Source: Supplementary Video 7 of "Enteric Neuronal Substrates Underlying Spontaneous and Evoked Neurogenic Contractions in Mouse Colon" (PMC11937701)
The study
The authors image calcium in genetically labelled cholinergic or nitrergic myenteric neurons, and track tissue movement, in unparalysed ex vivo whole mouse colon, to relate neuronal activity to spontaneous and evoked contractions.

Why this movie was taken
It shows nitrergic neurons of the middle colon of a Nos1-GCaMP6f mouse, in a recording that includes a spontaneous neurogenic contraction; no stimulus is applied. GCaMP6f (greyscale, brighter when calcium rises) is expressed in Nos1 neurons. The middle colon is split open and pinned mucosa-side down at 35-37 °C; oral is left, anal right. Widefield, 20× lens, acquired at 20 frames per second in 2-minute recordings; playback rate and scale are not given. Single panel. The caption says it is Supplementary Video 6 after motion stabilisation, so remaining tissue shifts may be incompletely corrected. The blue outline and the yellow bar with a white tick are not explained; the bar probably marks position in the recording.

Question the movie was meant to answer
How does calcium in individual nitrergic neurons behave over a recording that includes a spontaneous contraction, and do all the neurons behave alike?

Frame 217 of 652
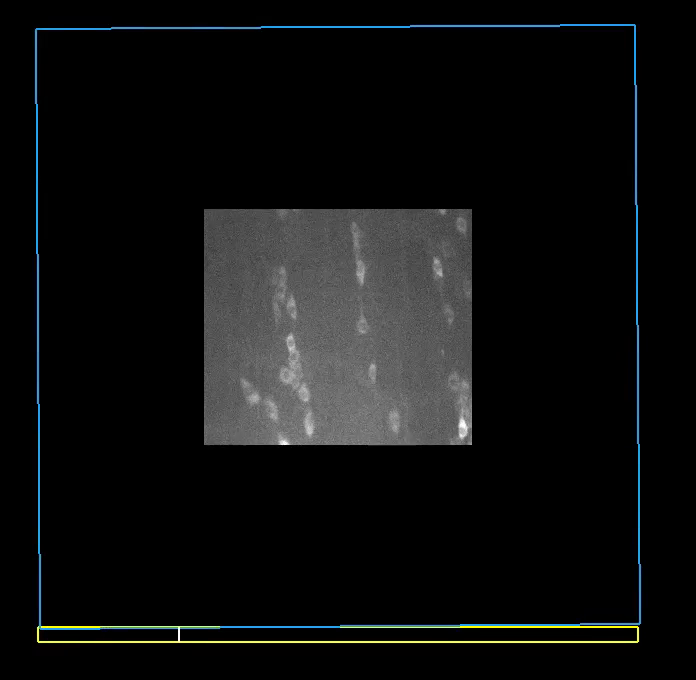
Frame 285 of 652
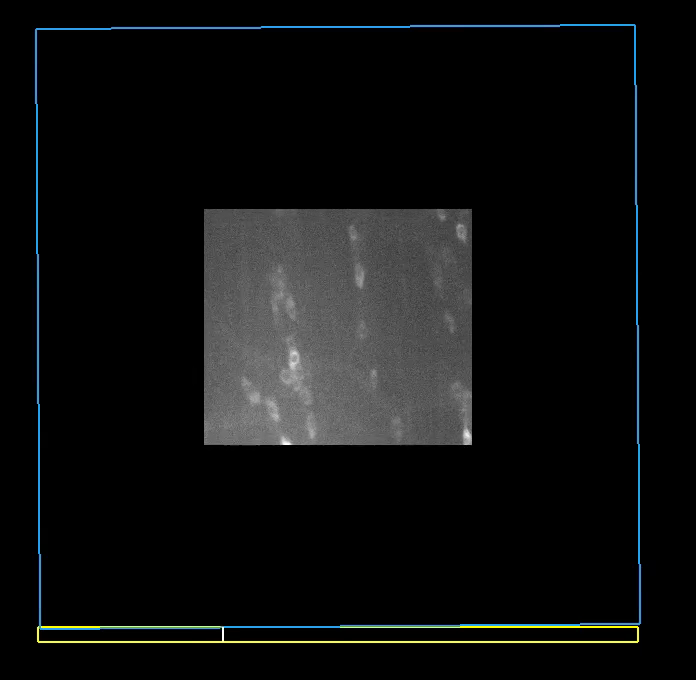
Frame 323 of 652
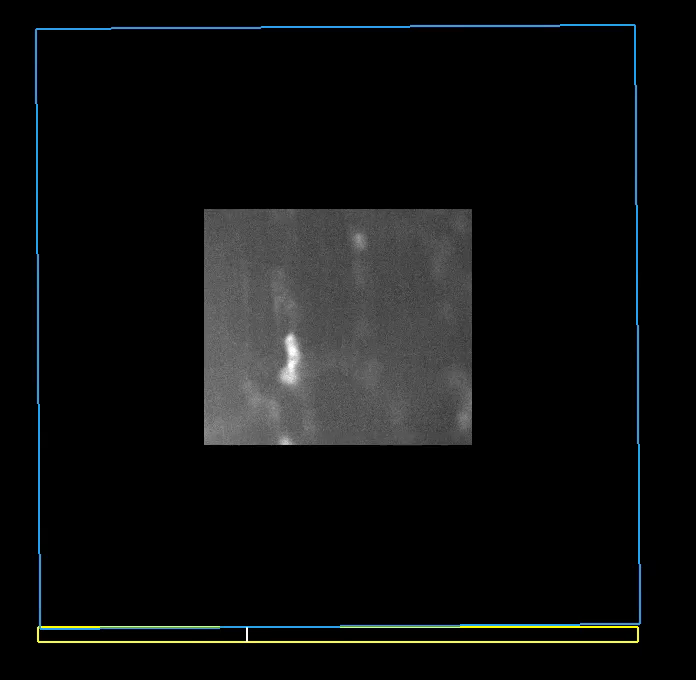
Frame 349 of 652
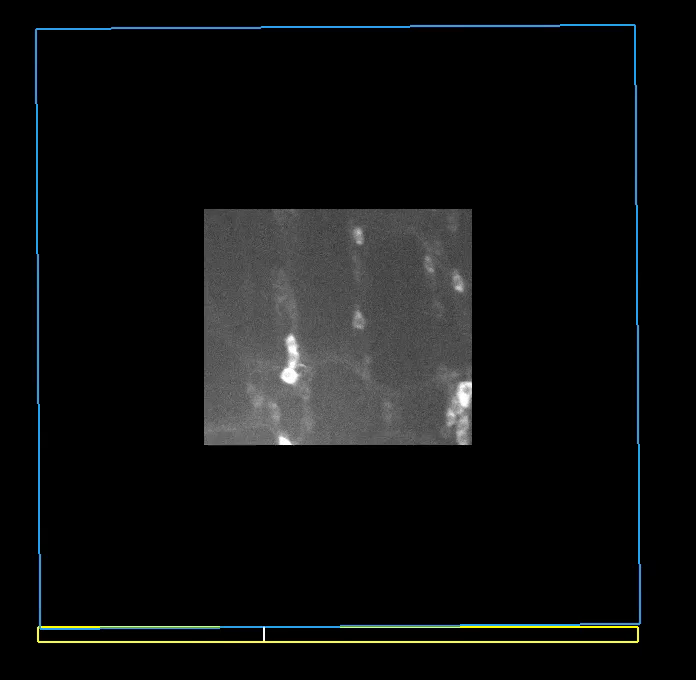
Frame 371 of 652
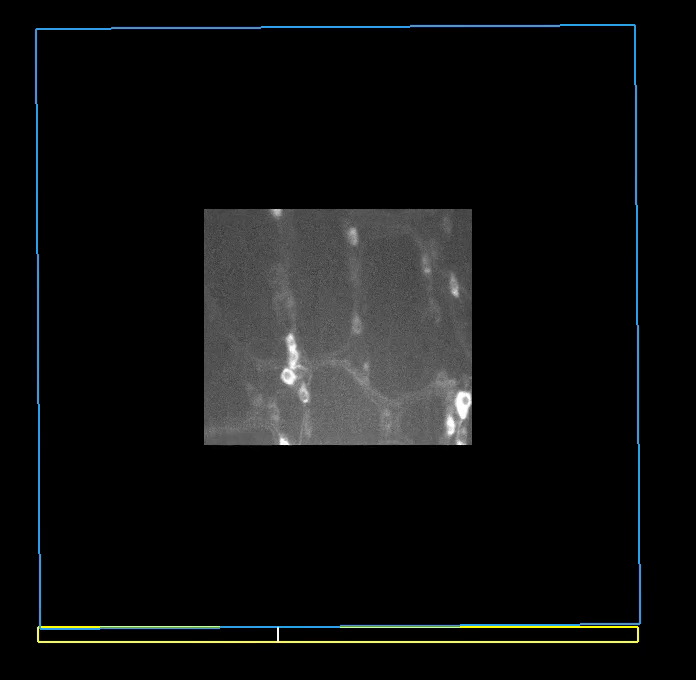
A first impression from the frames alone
Some nitrergic neurons belong to both the pre-contraction volleys and the sustained contraction response. A simple split would be volley cells that fall silent versus other cells that switch on. The round oral neuron and its upper neighbours break it. They brighten with the oral group at about 56, 205, 223 and 242, then become the brightest oral cells from about 317 and stay raised for about 100 frames. Their volley partners (lower-end oral neuron, outermost oral neuron) stay low in the same sharp field, apart from one outermost-cell transient. Cells that share input before the contraction therefore diverge during it. Inference: the cluster receives an extra drive, such as slow synaptic excitation or descending input, or its partners receive an inhibition the cluster lacks. Earlier nNOS work described activated and silenced groups, but this switch from shared to opposite behaviour bears on how the classes are wired.

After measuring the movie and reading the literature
Some gut inhibitory neurons active before and during contraction
In one colon contraction, a cluster of three nitric-oxide-making gut neurons flashed loosely with their neighbours beforehand and then stayed bright while those neighbours went quiet, which the source paper already plots for these same cells.

Nitrergic neurons in the colon include inhibitory motor neurons and descending interneurons. The first reader proposed that a small oral cluster breaks a simple split into cells that stop and cells that start at a contraction.

The observation holds for 3 of 3 marked cluster cells in the single contraction available. The round neuron peaks near frames 57, 207 and 227, then exceeds its earlier range from 323 for about 84 movie frames (mean 123 against 61). The two cells above it also do both, although the second one's contraction mean stays under its earlier p95. The lower-end and outermost neurons fall from 80 to 37 and 68 to 25, apart from one transient at 331. The round soma is the same in both epochs. Focus shifts during the contraction, but a blur-tolerant window keeps the divergence and the lower-end cell falls first, from about 265. The immediate lower neighbour is a separate cell that turns on briefly.

The wiring inference is weak. The named pair round and lower-end does not share volleys beyond chance (r 0.17, p 0.10), and within the volley window round-outermost does not either (p 0.12). Over the whole pre-contraction period, 3 of 5 on ROIs follow the off cells' volleys, with r 0.26-0.34, against 15 of 15 off ROIs, mostly above 0.4. Volley correlation does not predict the contraction response. In another preparation, 8 of 15 and 9 of 28 on cells had earlier excursions, with almost no synchrony. This looks like loose population activity. Whether the cluster gains excitation or its partners are inhibited is untested.

The source paper already contains the finding. Figure 8B boxes these cells as 6, 7 and 8 and plots transients before and around movement onset followed by the large response, beside off cells that flash and cease. Its text gives 90.8% tonic and 39.6% on cells, so overlap is nearly forced. It does not name the dual membership, and Figures 9 and 10 do not resolve it. The earlier nNOS-GCaMP3 study described its on cells as little active beforehand; the mixed class refines that, but this paper plots it.

A possible remainder is that short-on cells join the volleys and long-on cells do not: 2 of 2 against 0 of 2 here, with a fifth on ROI that fits neither. That is a hint from one contraction. Overall: confirmed, already plotted, low interest.

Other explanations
1. Focus or movement makes partners look silent. FOR: blur 316-323, later plane shift, soft upper group. AGAINST: decline starts about 265; 12-px signal still falls by nearly half; nearby cells sharp at 357-391; blur cannot raise the round cell. About 7% as main cause; it probably biases amplitudes.
2. Different overlapping cells give volley and sustained signals. FOR: packed widefield cluster. AGAINST: same ring in both epochs. About 5% for the round cell, 15% for the upper two, which the automatic detector merged.
3. No specific shared input: loose population-wide activity overlaps an independent contraction response. FOR: mean r 0.19 over 24 ROIs; volley correlation does not predict response (rho -0.31, p 0.14); round/lower-end not significant; on ROIs have r 0.26-0.34 with the off pool, mostly above 0.4 for off ROIs; r 0.04 and 0.09 in mmc9 and mmc8. AGAINST: 3 of 5 on ROIs beat the shift null. About 60%; compatible with the best explanation, but it undercuts the wiring inference.
4. Extra excitation of the cluster versus inhibition of partners: inseparable here.

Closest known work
PMC11937701 (source, opened): same cells and both behaviours plotted; differs only in not stating dual membership in words or testing pairs. PMC4639702 (opened, text and caption only, its figure not viewed): nNOS-GCaMP3 mouse colon; active neurons fall silent, others with 'little spontaneous activity' show long trains at the motor complex; interpreted as inhibitory motor neurons and interneurons. Same: on/off split. Differs: the mixed class is not described. Left as new beyond both: only the pairwise and off-pool correlations, on one contraction. PMC7418536 and PMC3796268 (search abstracts only, not opened): coordinated 2 Hz myenteric firing; nNOS-knockout muscle recordings.

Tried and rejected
Defocus as sole cause: not supported by larger-window integration and timing. Overlapping-cell swap: rejected for the round cell only. Volley correlation predicting contraction response: no (24 ROIs, rho -0.31, p 0.14); larger pre-contraction fluctuation goes with a smaller response (rho -0.52, p 0.01), against any idea that volley activity marks on cells. On versus off membership in the volleys: 3 of 5 versus 15 of 15. First population run held 32 ROIs including border artefacts, removed by a variance cut. First mmc9 tracker returned nothing; a faster one worked with gaps; mmc8 traced the same way, with large tissue shifts of up to about 200 px, so those traces are less secure.

